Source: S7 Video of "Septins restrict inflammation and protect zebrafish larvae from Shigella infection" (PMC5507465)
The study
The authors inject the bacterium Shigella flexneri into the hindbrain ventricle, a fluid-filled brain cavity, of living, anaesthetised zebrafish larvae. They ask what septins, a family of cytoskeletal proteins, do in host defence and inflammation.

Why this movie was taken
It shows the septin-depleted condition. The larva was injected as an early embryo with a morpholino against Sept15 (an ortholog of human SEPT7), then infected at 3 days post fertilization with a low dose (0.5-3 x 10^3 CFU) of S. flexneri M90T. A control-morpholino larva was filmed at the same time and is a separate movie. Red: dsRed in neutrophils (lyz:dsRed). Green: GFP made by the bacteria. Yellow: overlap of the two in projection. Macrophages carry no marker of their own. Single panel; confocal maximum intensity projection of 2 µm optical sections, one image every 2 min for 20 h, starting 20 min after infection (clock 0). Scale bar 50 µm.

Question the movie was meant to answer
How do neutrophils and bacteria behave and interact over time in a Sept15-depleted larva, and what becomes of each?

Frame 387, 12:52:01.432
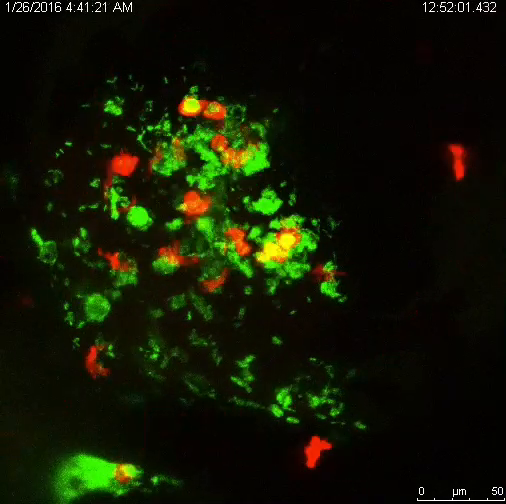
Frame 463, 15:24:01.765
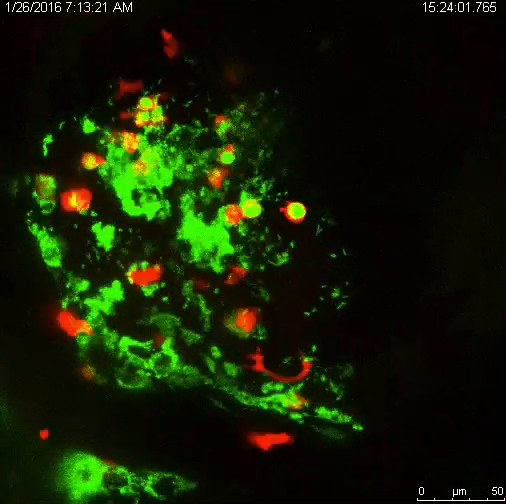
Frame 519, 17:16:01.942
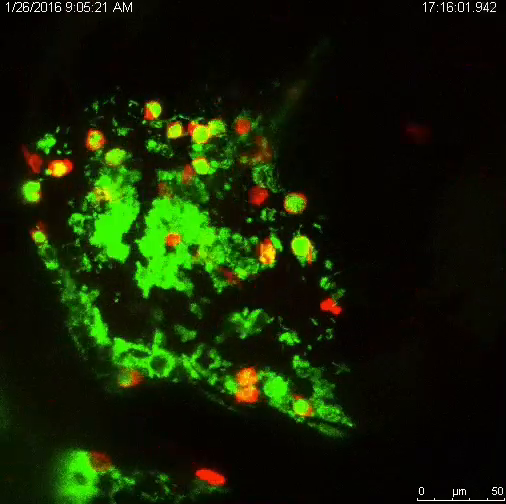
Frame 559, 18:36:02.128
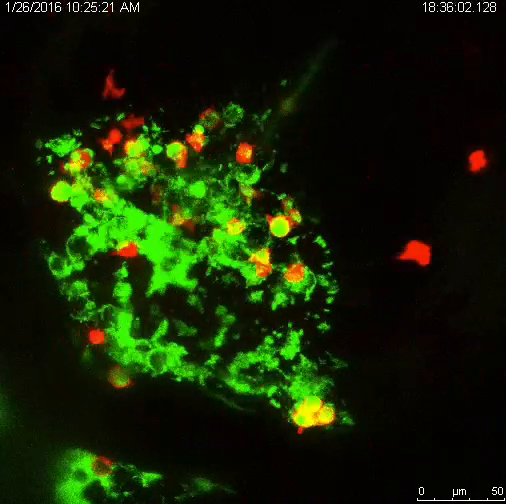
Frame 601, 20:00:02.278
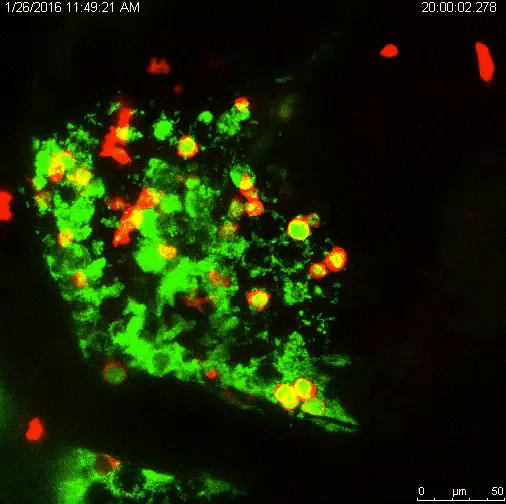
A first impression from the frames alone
Loaded neutrophils fall into two classes, smooth GFP fill and granular GFP fill. Seen: many rounded neutrophils have a GFP core inside a thin dsRed rim. The cores differ. Around 17:08-17:16 (frames 515-519) one sphere at the core's edge is speckled with resolvable GFP grains, while its neighbour is uniformly bright. The smooth one, or an identical successor, stays at this edge to the end. Inference: granular cells could hold intact bacteria. Smooth cells could hold one tightly packed vacuole, or soluble GFP leaked from lysed bacteria. The second option would mean the smooth, persistent spheres are sites of killing and not shelters, which reverses the simplest reading of them. Detector saturation could also erase grain.

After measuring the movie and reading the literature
Grainy infected neutrophil becomes the smooth one
The bacteria-filled neutrophil that looked grainy turns into the smooth-looking one within minutes as it brightens, so for this pair the two looks come from brightness and an over-bright green channel, and they do not show whether the bacteria inside are alive.

What the movie cannot test comes first: it has no separate depth slices, no unsaturated data and no marker of bacterial life. Why a cell dims, and whether its bacteria are alive, stay open.

Late in this infection many neutrophils round up around a green core. The first reader saw speckled and smooth cores and asked whether they separate living from killed bacteria. The picture at frames 515-519 is as described.

Following that speckled cell answers the question for this pair. It is smooth at frame 499, speckled at 507-509, smooth at 511, speckled at 515-517 and 521, and smooth from 523. It then becomes the sphere that stays bright to the end. Its green core, red rim and radius rise and fall together (rho about 0.9) while the frame is steady. I infer, without proof, that it moves at the edge of the imaged depth or is shaded.

Both looks have simple sources. The dim grain has the size of pixel noise, and bacterium-scale contrast is lower than in bacterial clusters of equal brightness. Bright cores lie at the display ceiling, and brightening and clipping lumpy patches makes them equally smooth.

For other cells the case is weaker. Of 22 strictly rimmed tracks, 8 cross between dim and near-ceiling, and about 4 of these show a clear change of look; 6 stay bright and 5 never become bright. The red rim follows green only moderately in the crossing tracks (median rho 0.54, 7 of 8 positive). Texture falls with brightness over 529 detections, but in the dimmest range two textures fit slightly better than one. Neutrophils with coarse green lumps exist, so real differences in filling remain.

In the high-dose movie relative texture falls with brightness, mostly below clipping, so packing or blur contributes. The control and low-dose movies lack bright filled spheres and offer no test.

The killing reading is not new: the same group took diffuse, fading GFP in neutrophils as degraded Shigella (PMC3764221). The source paper shows filled spheres in Fig 2F, and I found no analysis of texture in the passages and figures opened.

The named contrast is best regarded as an imaging artefact (about 92%). Absence of any distinct class in the movie is less certain (about 70%). The remaining idea, that diffuse GFP lingers abnormally in Sept15-depleted neutrophils, rests on one clipped cell (about 7%). Unsaturated stacks with a viability reporter would test it.

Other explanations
(a) Two real classes, intact against lysed or packed: contradicted for the named pair, because the grainy cell is the smooth one. For other cells it is not excluded: 11 of 22 tracks stay on one side, and one of four brightness bins weakly favours two textures outside the clipped range. Many tracks are short. About 20%, with degree of filling as the simpler cause.
(b) Fast real change of content: needs several reversals in minutes with dsRed and radius in step. Under 2%.
(c) Identity swap at the site: U is separate and close to its last position in every kept frame from 499 to 523. About 4%. Other tracks have gaps, so swaps are likelier there (for example 439-447 in track 423-459).
(d) Soluble GFP in the filled spheres: U is more uniform than bacterial clusters when unsaturated, and the same group reads diffuse GFP as degraded Shigella; blur gives the same look. Cannot tell, about 40%.
(e) Packed intact bacteria: equally compatible with a clipped projection. About 50%.

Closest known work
Nearest, opened: PMC3764221. In wild-type zebrafish larvae, lyz:dsRed neutrophils quickly degrade engulfed GFP-Shigella, indicated by diffuse GFP that accumulates transiently and declines. Same: diffuse GFP in a neutrophil read as killing, so the first reader's key inference is already in print. Different: wild type, and a fading signal; here one sphere stays near the display ceiling for about 2.5 h (frames 523-601). Left as new: nothing established; only the open question of whether GFP lingers in Sept15 morphants. PMC5507465 (source, opened): filled neutrophils shown, texture not analysed. PMC5196024 (opened): Bdellovibrio rounding Shigella, not neutrophil texture. PMC8078660 (abstract only): S. aureus niche in zebrafish neutrophils. PMC5499208 (abstract only): maximum projections create misleading artefacts.

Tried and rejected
Backward tracking before frame 495 lost the cell and is not used. Grain matching gave no persistence above a mirrored null, but is weak on small patches. A whole-frame focus or shift event was rejected. The glow control becomes structured late, so only its fine noise is used. The loose detector accepts unrimmed clumps, so a strict red-rim version was run: 22 tracks, 8 crossing, about 4 clear by eye. An earlier blanket claim that texture is one continuum was narrowed because the dimmest bin weakly favours two components.

